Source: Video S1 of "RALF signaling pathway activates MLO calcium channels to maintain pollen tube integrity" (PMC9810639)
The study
The authors ask how RALF4/19, small peptides made by the pollen tube, and their receptor kinases relate to calcium signalling in pollen tubes. They image a calcium sensor in living pollen and test candidate calcium channels in mammalian cells.

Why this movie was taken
It is the control for movies in which RALF peptide (500 nM) is added to growing pollen tubes. Here only pollen germination medium, without peptide, is added (label "Add Medium"). The pollen comes from a transgenic Arabidopsis thaliana line expressing the calcium sensor GCaMP6s from the Ubiquitin 10 promoter (green, brighter when cytosolic calcium rises). Pollen was germinated for about 6 h at 22 °C on agarose medium, then filmed on an inverted fluorescence microscope with a 20x objective. Single panel; the printed clock runs from 00:00 to 03:49, read as min:s, about 1 s per frame. No scale bar in the frames. The label is present in both the first and last frames, so the exact moment of addition is unsure.

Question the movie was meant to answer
Does adding medium alone change the calcium signal in the pollen tube, and if so, when and where?

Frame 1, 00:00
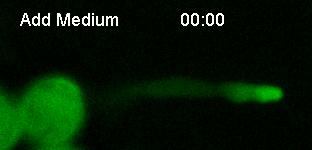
A pollen grain has germinated and sent out a single tube, a polarised cell outgrowth that in the pistil would carry two sperm cells to an ovule. Pollen tubes extend only at the apex, where secretory vesicles deliver membrane and soft wall material while turgor drives expansion. Work in many pollen tubes shows that calcium entering through channels in the apical plasma membrane builds a tip-high cytosolic gradient, often oscillating, which helps coordinate exocytosis and actin turnover. RALF4/19, secreted by the tube itself, bind receptor kinases at its surface, and the study asks whether this signalling feeds into calcium entry. This control tests whether adding liquid medium, with its mechanical, osmotic and ionic disturbance, is enough to shift calcium.

At the start the tube already appears polarised: GCaMP6s is brightest in the rounded apex, weaker just behind it and faint along the shank, consistent with a tip-focused calcium gradient. That suggests a living, probably growing tube, though one frame cannot show growth. The grains are also bright, but GCaMP6s reports by intensity alone, so their thickness, sensor content and perhaps autofluorescence may explain this without high calcium. The dim shank may likewise lie partly out of focus. Changes over time at the apex will therefore be the safer readout.

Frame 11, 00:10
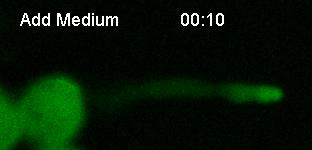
The tube's apical calcium makes a small further rise and then drops, while its tip-high polarity persists. GCaMP6s at the apex climbs about 15% to a peak at 00:04, eases by 00:07 and by 00:10 has lost about 40% of that peak. The region just behind falls with it, by about a quarter. The grain and mid-shank also dim, but only by about 10-15%, so bleaching or a lamp change can account for a small part of the apical loss. The tip outline stays equally sharp, which argues against a focus change.

The fall therefore probably means that calcium entry at the apical membrane has slackened while pumps and cytosolic buffers keep clearing it. Since GCaMP6s releases calcium slowly, the underlying decline may be sharper than the sensor shows. A brief rise followed by a fall could be an ordinary apical calcium spike or a response to the medium; without the moment of addition, these cannot be separated.

The tip has not visibly advanced, but Arabidopsis tubes commonly grow only a few micrometres per minute in vitro, so ten seconds cannot show whether growth has stopped.

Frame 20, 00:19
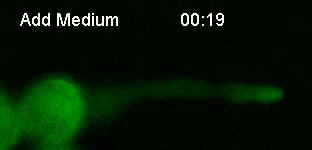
Apical calcium falls further and then levels off, while a second change begins at the opposite end of the tube. GCaMP6s at the apex keeps dropping until about 00:16 and holds there to 00:19, still about two and a half times the shank, so the tip-high polarity weakens without disappearing.

From about 00:15 the tube base beside the grain brightens as a broad signal, and by 00:19 it has roughly tripled and reaches about a quarter of the way along the tube. The grain's tube-facing side brightens with it by nearly a tenth, while its far side does not. The mid-shank stays flat, so this is not calcium spreading back from the apex. It is probably a local rise at the grain-tube junction, through entry there or release from internal stores, perhaps provoked by the added medium. The whole specimen starts a slow sideways drift at about 00:13, but the grain's upper outline and the tip outline stay sharp, so refocusing is less likely though not excluded. Whether the basal signal spreads along the tube should help decide. The tip has not visibly advanced.

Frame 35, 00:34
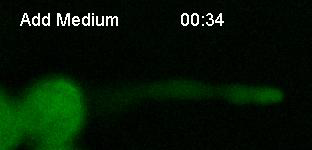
The basal calcium rise is cleared within about 15 s, and a separate, weaker rise then appears in the mid-shank. GCaMP6s at the tube base and along the grain's tube-facing side fades from 00:19, halving in about 5 s and returning close to its starting level by 00:34. Pumps returning calcium to stores or out of the cell probably explain the decay. The tube-facing side of the grain loses more than the grain as a whole, which favours calcium over a general change of focus or light.

From about 00:31 a stretch of the mid-shank brightens by roughly a fifth overall and by about 40% at its centre, within a second or two. The shank on either side changes little, so this is a local rise and not a wave arriving from the base. The apex dims until 00:31, then gains about 30% by 00:33, at nearly the same time as the mid-shank. Two sites separated by quiet cytoplasm suggest local entry or store release at each, although a single-wavelength sensor cannot prove it.

A weak tip-high gradient persists, so polarity is retained. The apex holds its position, suggesting slow or paused growth, although advance over 15 seconds could be under a micrometre.

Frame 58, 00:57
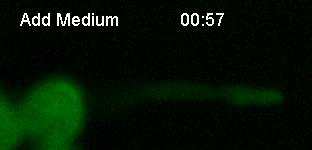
The apex produces a small, short-lived calcium rise that spreads into the region behind it. GCaMP6s at the tip dips at 00:36, then climbs by about half to a peak near 00:43. The subapex peaks at about 00:46, when the very tip is already fading, so the signal passes backward over roughly three seconds. Both regions then fall steeply to about 00:50 and reach a low by 00:55-00:57. The apex is then little brighter than the subapex but still well above the shank.

A brief bout of calcium entry at the apical membrane, followed by diffusion backward, buffering and pumping, would probably explain this. The grain fades slowly through the tip's rise, so a brighter lamp did not cause it. The grain does brighten slightly at 00:51-00:54, when the tube is dim, so some of the apparent loss could be a focus shift. The fading from 00:04 and this smaller peak could belong to irregular calcium spiking, but one complete rise and fall cannot establish a rhythm or link it to the medium.

The mid-shank holds its earlier raised level until about 00:48 and then declines, with no sharp rise following the apical one. The basal signal does not return. The apex has still not measurably advanced, consistent with slow or paused growth.

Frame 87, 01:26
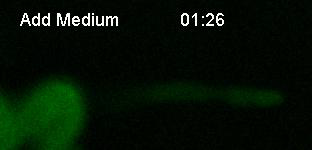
The apex makes a brief, spike-like calcium rise on a declining baseline. Apical GCaMP6s fades from about 01:03 to a low at 01:11-01:14, then nearly doubles within about two seconds to a peak at 01:16. It decays over the next ten seconds or so. The subapex follows, peaking at 01:19-01:21, so the signal starts at the very tip and spreads backward over three to five seconds. This fits a short burst of calcium entry at the apical membrane, with diffusion, buffering and pumping shaping the slower fall. The grain does not brighten at 01:16, which argues against a lamp fluctuation.

This peak follows the one near 00:43 by about 33 s, compatible with repeated apical spiking, though two peaks do not establish a period. The grain also loses about a sixth of its signal in this interval, so bleaching contributes to the falling baseline.

The base shows no new rise. A short stretch of the proximal shank brightens by about a third at 01:05 and fades within a few seconds, too faint and brief to interpret firmly. The apex still holds its position after nearly 90 s, strengthening the case for very slow or paused growth. In other Arabidopsis tubes, apical calcium spikes are most common when growth is slow or arrested (PMC5853864).

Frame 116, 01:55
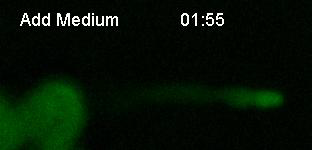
The tube rebuilds a strong tip-high calcium gradient. Apical GCaMP6s reaches a low at about 01:32, begins to recover at the very tip by 01:34-01:36, jumps most steeply at 01:43-01:44, then stays high through 01:55 with a shallow dip at 01:50. At its peak the tip is about three times its low. The region just behind brightens slightly later and reaches only about twice its low, while the mid-shank stays dim and the grain does not brighten. This order fits renewed calcium entry through the apical membrane, with diffusion carrying some calcium backward and buffers and pumps confining it. The tip's outline does not become crisper, so refocusing is an unlikely cause.

The rise is larger and longer than those at 00:43 and 01:16, so a simply damped oscillation now looks unlikely. The grain has faded by nearly half since 00:00; measured against it, the apex returns close to its starting brightness, so bleaching accounts for much of the difference between this peak and the first. Entry outpaced removal during the climb and then roughly matched it for more than 10 s, either as spontaneous irregular spiking or as recovery after a disturbance by the medium. The apex still has not measurably advanced, so renewed calcium entry has not yet been followed by visible growth.

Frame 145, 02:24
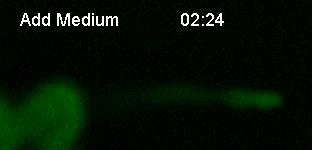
The apex gradually gives up the large calcium rise but keeps a moderate tip-high gradient. Apical GCaMP6s eases from 01:55 and is clearly dimmer by 02:05. It regains about a fifth at 02:09-02:13, with a small matching rise just behind, and settles by about 02:19 to a level that hardly changes to 02:24. The region just behind changes less, so the gradient flattens mainly because the very tip loses signal. Entry at the apical membrane has probably slackened while pumps and buffers clear calcium, with one short extra bout of entry near 02:10.

The grain dims by only about a tenth, so bleaching or lamp drift explains little of the apical decline; local refocusing is still possible. The whole event, rising from 01:34 and falling until about 02:19, lasts longer than the earlier peaks, which favours irregular fluctuation over a fixed rhythm.

A few seconds after the 02:10 rebound, the mid-shank brightens by about a fifth and stays up to about 02:22, while the very tip is falling. This is a weak local rise, perhaps some calcium spreading back from the apex or local release; nothing travels on to the base. The apex has not measurably advanced, so the large rise was not followed by detectable growth.

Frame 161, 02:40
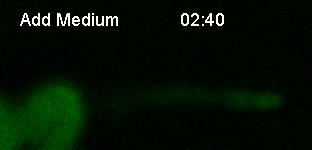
The whole tube dims together, so the shallow tip-high gradient keeps its shape at a lower level. GCaMP6s at the apex weakens gradually, apart from a slight pause near 02:33, and by 02:40 is about a quarter dimmer than at 02:24. The subapex loses the same fraction and the mid-shank nearly as much. The apex remains more than twice as bright as the shank, which suggests that some calcium entry continues at the apical membrane, nearly balanced by pumps and buffering.

Part of this dimming may not be calcium. From about 02:33 the grain and its neighbour both brighten by roughly a tenth while the tube fades. This is not bleaching or a dimmer lamp, but a slight focus shift toward the grains would do it. A fall in tube calcium is therefore plausible but less secure than the earlier changes confined to the tip.

The base and proximal shank stay at their low level, so there is no second basal calcium rise. The apex has not advanced, so growth remains undetectable after the large rise has decayed.

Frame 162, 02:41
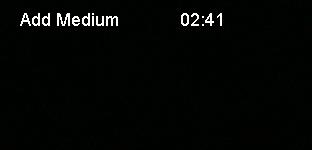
The cells' calcium state cannot be read at this moment, because grain, tube and faint background all vanish together within about a second. No calcium change would do this: GCaMP6s releases calcium too slowly, keeps some fluorescence even at resting calcium, and pollen wall autofluorescence does not depend on the sensor. A bursting tube would also leave the grain and spilled cytoplasm visible. The excitation light or detection was most likely interrupted, so the tube has probably carried on unseen with the low, weakly tip-high calcium it had at 02:40.

The interruption probably does not mark the arrival of medium. In the companion RALF4 movie, which carries the same kind of label from its first frame, the apex begins to brighten within two or three seconds of 00:00 and no dark moment occurs. By analogy the clock here most likely starts at or just after addition, though the label alone cannot confirm it. When signal returns, the apex should be compared with its level at 02:40, allowing for any shift in focus or position.

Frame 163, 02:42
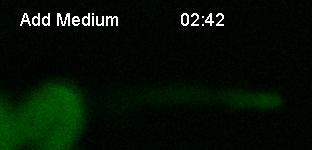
The pollen tube comes back intact and still polarised, with no calcium response to the interruption. GCaMP6s is again strongest in the apex, weaker just behind it and faint along the shank. Apex, subapex and grain all return to within a few percent of their level at 02:40, so apical calcium entry and its clearance have probably continued near their earlier balance. The reappearance itself is not a calcium rise, because grain and tube return together within about a second, as expected when illumination or detection resumes. The grain keeps its contents and no cytoplasm has spilled, which rules out bursting.

The grain and tube also lie almost exactly where they were. Pipetting liquid onto the sample would probably have shifted or refocused them, and the blackout lasts only about a second on the clock. A lapse in light or recording is therefore the simplest reading, and linking it to medium addition remains a guess. If medium did arrive here, it caused no immediate calcium surge, but one frame cannot exclude a delayed response.

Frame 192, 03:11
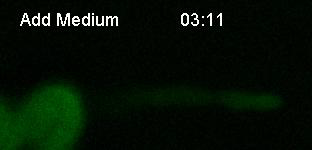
The apex makes another modest calcium rise and then clears it. GCaMP6s holds low to 02:47, jumps by about half at 02:48-02:50, most at the tip and slightly later in the region just behind, and stays high for about ten seconds. It then falls from about 03:01 to 03:11, when the terminal region is almost evenly dim but still above the shank. A short bout of calcium entry at the apical membrane, overtaken by buffering and pumping, probably explains this.

The grain dims slightly as the tip brightens, which argues against a lamp change. It brightens by about a tenth from 03:04 while the tip fades, so a small focus shift may exaggerate the fall. The tip outline does not change abruptly at the rise.

The rise begins about seven seconds after the blackout. It is smaller than the large rise around 01:44-01:55 and resembles the earlier brief ones, so it need not be a response to anything at that moment. The mid-shank gains about a quarter at 02:58-03:01, a weak local rise ten seconds behind the apical one, but no wave runs on to the base. The apex has not measurably advanced.

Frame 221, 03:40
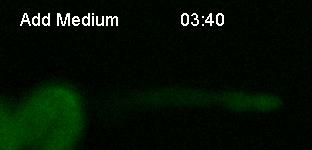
The apex passes through another calcium low and starts a modest recovery. Apical GCaMP6s keeps fading from 03:11 to its weakest around 03:20-03:26, when the apex is only about one and a half times the shank. It edges up by 03:28-03:32 and brightens at and just behind the very tip by 03:35. It slips back slightly by 03:40, leaving a weak tip-high gradient restored. Removal by pumps and buffers probably outpaced entry at first, and apical entry then picked up again.

In between, the proximal shank, roughly a third of the way from grain to tip, brightens on its own. Its signal rises by about a half at 03:23-03:24, reaches slightly further toward the mid-shank by 03:26 and fades over about ten seconds. The base beside the grain and the shank nearer the tip change little, so this is a local rise, probably entry or store release there, and not a wave crossing the tube.

The grain does not brighten with either event, so a lamp change is unlikely; local refocusing may contribute. The apical rise comes about 45 s after the one that began at 02:48 and stays well below the large rise near 01:50, so it fits the tube's irregular cycling. The apex has not measurably advanced.

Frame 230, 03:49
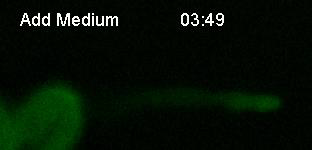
The apex resumes its recovery, and the movie ends with its tip-high calcium gradient strengthening. Apical GCaMP6s dips slightly at 03:42-03:44, then gains about a third by 03:48-03:49, most strongly at the very tip and somewhat less just behind it. The grain and shank do not brighten with it, so renewed calcium entry through the apical membrane, outpacing pumps and buffers, is the likelier explanation; a small focus change at the tip remains possible. The peak of this rise is not recorded.

Over the movie, apical calcium spikes irregularly, strongest at the start and again from 01:44 to 01:55, and small local rises come and go in the base and shank. If medium arrived at or just before 00:00, as the companion RALF4 movie suggests, the early apical peak and fall and the basal rise could include a response, but no sustained or tube-wide calcium increase followed. The tube remains intact and polarised, and its length changes by less than about 1% in nearly four minutes. This single tube is therefore a baseline for calcium activity under arrested or very slow growth.

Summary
A pollen tube normally extends at its apex, where calcium entering through plasma-membrane channels helps coordinate exocytosis and actin, while pumps and buffers keep the rise local. This tube maintains a tip-high GCaMP6s signal throughout, but its strength varies irregularly. The apex rises slightly to 00:04 and loses more than half of its signal by 00:16. It then peaks weakly near 00:43 and 01:16 and most strongly at 01:44–01:55, fading by 02:19. Smaller rises follow at 02:48–02:58 and from 03:28, the last still climbing at 03:49. The clearest spikes start at the very tip and reach the subapex a few seconds later.

Away from the apex, the tube base beside the grain brightens about threefold at 00:15–00:19 and fades by 00:34. Weaker local rises appear in the mid-shank near 00:31, 02:13 and 02:58 and in the proximal shank at 03:23. No wave crosses the tube, and it neither bursts nor measurably extends. Grain and tube vanish together at 02:41 and return unchanged at 02:42, an interruption of light or detection.

The grain, its neighbour and the mid-shank all lose about half their signal over the movie, so bleaching or falling illumination explains much of the long decline. The rises against that trend are better evidence for calcium changes.

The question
The movie answers this partly. Medium alone is followed by no sustained or tube-wide calcium rise. In the companion RALF4 movie, labelled in the same way, the apex begins to brighten within two or three seconds of 00:00 and there is no blackout, so medium was most likely added at or just before 00:00 here too. The early apical peak and fall and the basal signal at 00:15–00:19 could then include a brief response, but they cannot be told from the tube's own activity without a record before addition. In the RALF4 movie the apex reaches the top of the display range and stays there, and parts of the shank and base rise four- to sixfold and remain raised for a minute or more, far beyond the changes here. In a separate study, mock medium also left apical calcium unchanged, although RALF4 lowered it there (PMC11591785). The unmarked addition time, fading signal, single-wavelength sensor and single tube prevent a firm answer.

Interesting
1. Apical calcium spikes without detectable extension. The length from grain to tip changes by less than about 1%, so growth is probably below 0.5 µm/min if the grain is 20–25 µm across. Other Arabidopsis tubes show most of their calcium spikes when slow or arrested (PMC5853864), so these spikes may signify arrest and not growth. Confidence is moderate. Longer ratiometric imaging of growing and arrested tubes, with a scale, would test it.

2. The base and separate stretches of shank brighten locally while their neighbours stay quiet. This could be local entry or store release. Confidence is moderate for the basal rise and low for the weaker ones, since refocusing could mimic them. Z-stacks with a calcium-insensitive reference, then channel or store inhibitors, would separate these.

3. A brighter terminal zone meets the dimmer subapex at nearly the same place whenever the apex is active. It may mark the vesicle-rich apex, where entry is confined, or a tilt or change in tube thickness; video compression sharpens the step. Confidence is low. Confocal imaging with vesicle, actin and cytosolic volume markers would test it.

